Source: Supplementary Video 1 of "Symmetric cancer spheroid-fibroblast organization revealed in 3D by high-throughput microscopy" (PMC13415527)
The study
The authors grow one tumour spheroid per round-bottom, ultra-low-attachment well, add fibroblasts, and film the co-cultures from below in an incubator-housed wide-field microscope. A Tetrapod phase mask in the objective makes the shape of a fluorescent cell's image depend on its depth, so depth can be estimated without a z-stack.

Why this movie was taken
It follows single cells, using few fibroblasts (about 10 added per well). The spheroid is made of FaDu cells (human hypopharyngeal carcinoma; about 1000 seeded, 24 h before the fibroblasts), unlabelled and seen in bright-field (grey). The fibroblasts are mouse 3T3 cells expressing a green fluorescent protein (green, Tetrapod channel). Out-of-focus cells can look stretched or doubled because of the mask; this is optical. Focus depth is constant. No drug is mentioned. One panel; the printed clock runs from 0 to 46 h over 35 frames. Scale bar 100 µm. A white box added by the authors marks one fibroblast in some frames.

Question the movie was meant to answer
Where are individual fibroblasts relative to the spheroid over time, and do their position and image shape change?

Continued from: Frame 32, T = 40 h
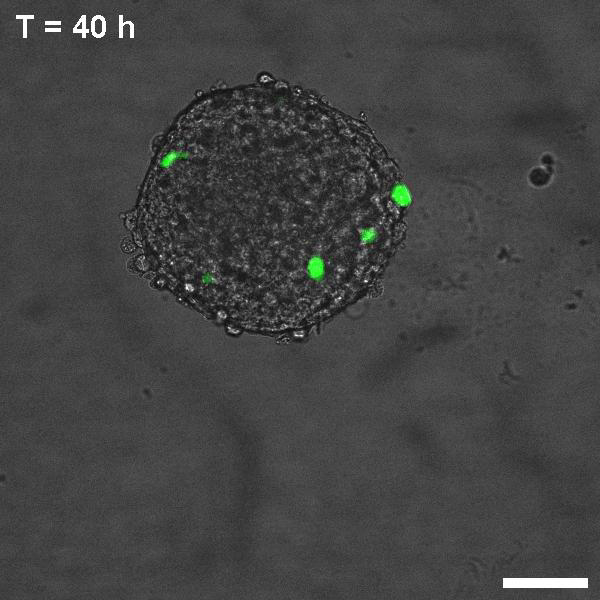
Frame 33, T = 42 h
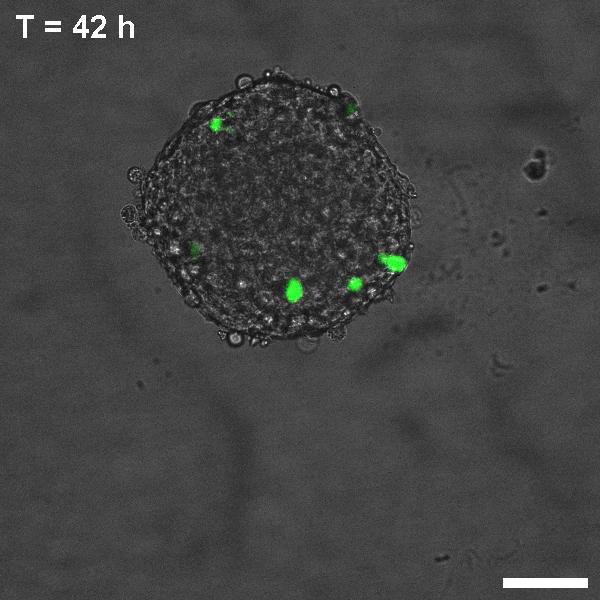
The tumour reverses and makes its largest backward turn so far, carrying its fibroblasts as passengers. The five established GFP-expressing cells swing about 24–31° around its centre in two hours, opposite to the long turn between 28 and 38 h, and the FaDu rim turns back by a similar amount. A shared, fast reversal favours passive rolling over independent crawling.

Tilt is at most slight: the smaller neighbour and the bright oval fibroblast sit only about 3–6 µm farther out, undoing part of their 40 h inward shift, while the fibroblast across sits a few micrometres farther in.

The boxed fibroblast stays at the rim but elongates, with a blunt inner tail. It may be spreading on the tumour or spanning focus. The fibroblast across becomes one compact spot with two faint inner patches, so part of it, or another body, may lie at a different depth; division remains unproven.

The sixth signal brightens at the rim, about where rotation predicts, supporting a tumour-attached cell, probably a fibroblast, although autofluorescence remains possible.

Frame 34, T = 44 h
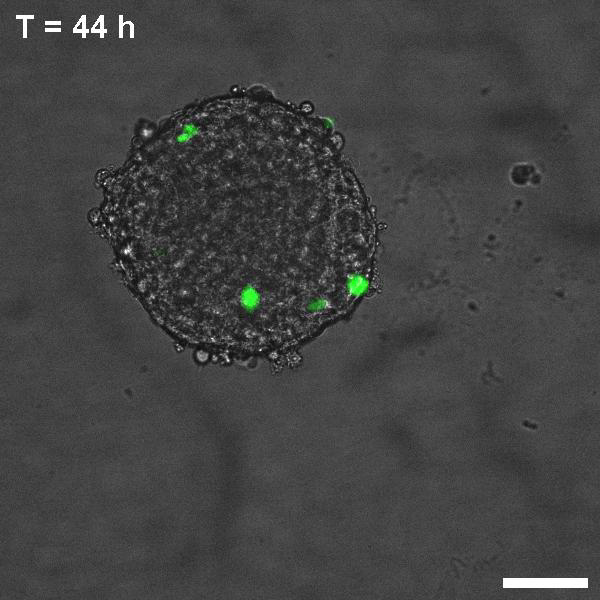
The tumour drifts and tilts more than it spins, with its fibroblasts still attached. It shifts about 30 µm past floor debris, yet most GFP signals and several FaDu rim cells turn only about 2–6° around its centre, continuing the backward turn; the faint fibroblast turns slightly more.

The bright oval fibroblast sits about 11 µm farther in, while the sixth signal, opposite it, moves about 13 µm out. Tilting explains these reciprocal shifts better than invasion. The boxed fibroblast and its smaller neighbour keep their spacing and nearly their distance from the centre, arguing against crawling.

The boxed fibroblast is compact and round again at the rim, so its 42 h elongation was not sustained spreading and may have been defocus. Its neighbour dims and elongates, and the faint one nearly disappears, probably through depth changes, though GFP loss is possible. The fibroblast across forms two touching lobes, leaving division unresolved.

The sixth signal now overlaps a round body protruding from the rim. This strengthens its identity as an attached cell, probably a dim fibroblast, without excluding autofluorescence.

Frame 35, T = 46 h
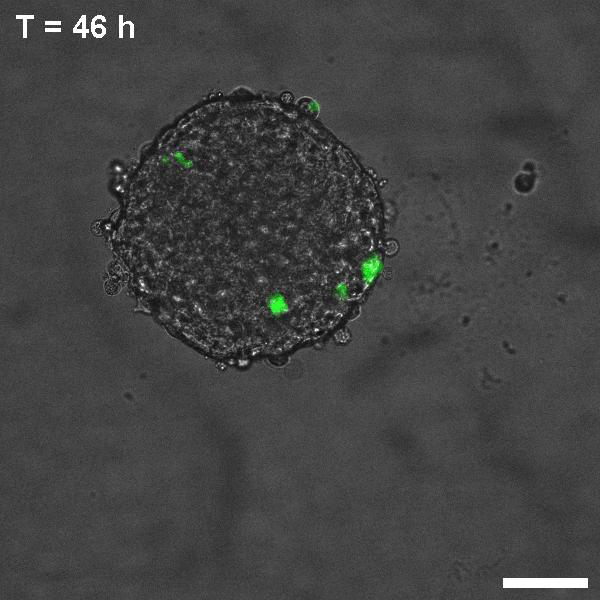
The movie ends with the tumour reversing once more and its fibroblasts still attached. Four established GFP signals and the sixth swing about 8–16° around its centre, undoing part of the backward turn of 40–44 h. The bright oval fibroblast sits about 12 µm farther out and the one across about 12 µm farther in, so tilt again explains these shifts better than invasion.

The fibroblast across forms two bridged lobes turned almost perpendicular to those at 44 h, plus a weak outer spot. That reorientation suggests it crossed focus and weakens division, although the extra spot leaves a second body possible. The boxed fibroblast stays at the rim, broader and mottled, about 10 µm closer to its smaller neighbour; spreading or defocus could explain this. The faint signal is gone, so its fate is unknown. GFP fills only the outer part of the sixth signal's round body, so it may be a small fibroblast beside a FaDu cell.

The tumour, now about 310–320 µm across against 230 µm initially, has probably grown. Over 46 h, fibroblast attachment is well supported; invasion is not demonstrated.

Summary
The low-attachment well gives 3T3 fibroblasts little to grip, so the cohesive FaDu spheroid is their likely anchorage. Rounded fibroblasts reached its rim within about 1 h, probably by settling or flow, because the spheroid hardly moved and unlabelled cells were gathered too. By 6 h three stayed with the tumour, while two unattached cells lost visible GFP.

The spheroid then turned, rocked and tilted with its fibroblasts attached, most simply by passive rolling. It swung about 30° one way between 6 and 11 h and 15–20° back within the next hour; later about 45–50° one way between 28 and 38 h, about 25–30° back between 40 and 42 h, and 8–16° forward again at the end. Tumour texture turned with the fibroblasts. Image splitting and merging accompanied this motion, suggesting depth changes.

The boxed fibroblast is the partial exception. From 14 to 20 h it travelled along the tumour's edge, mostly carried, but with about 15–20 µm not explained by the turn. By 21 h its likely signal lay some 40 µm from where rotation would have put it, inside the outline, and it was back at the rim by 26–28 h. Crawling or slipping over the surface is plausible.

The spheroid widened from about 230 to 310–320 µm, consistent with FaDu proliferation, although flattening could contribute. Neither invasion nor fibroblast division was established.

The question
The movie answers it partly. Lateral position is clear: fibroblasts begin detached or touching (0 h), then several stay at or within the tumour outline (6–46 h), moving mainly with the whole spheroid. The boxed one also changes its spacing to its smaller neighbour, from about 47 µm at 14 h to 70 µm at 20 h and 35 µm at 26 h. Image shape clearly changes: the fibroblast across from the boxed one is compact at 28 h, in separate pieces at 38 h and bridged at 46 h, while the boxed one is compact at 17 h and mottled at 28 and 46 h.

Depth is only inferred. Without a calibrated reading of mask shape or a visible tumour surface in depth, a fibroblast inside the outline could be above, below or within the spheroid. Early split images share one direction, as the mask would impose; the pieces at 36–38 h do not, so some shape change there may be real. Identities between 0 and 1 h, and the faint cell's fate, remain unresolved.

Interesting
First, the spheroid swings back and forth rather than spinning steadily. Flow or an uneven resting shape could cause this; collective motility seems less likely. I am fairly sure of the reversals, not the cause. Compare beads or fixed spheroids in the same wells, then myosin inhibition; beads on the surface would also show how much of the boxed fibroblast's motion is its own.

Second, the bright oval fibroblast and the one across stay about 90–95 and 112–114 µm from the centre at 17 and 46 h, while the tumour's radius grows by roughly 25–30 µm. FaDu growth might bury them without active invasion, but tilt could do the same. Confidence is low. Confocal or light-sheet imaging with labelled FaDu membranes, with and without proliferation block, would test this.

Third, a rounded, unlabelled pair remains about 160 µm from the tumour at 17 and 46 h, never visibly spreading. Gathering is therefore incomplete, and these cells may be dead or lack anchorage. Their isolation is clear, their identity is not. A constitutive fibroblast label with viability and caspase reporters would distinguish these.

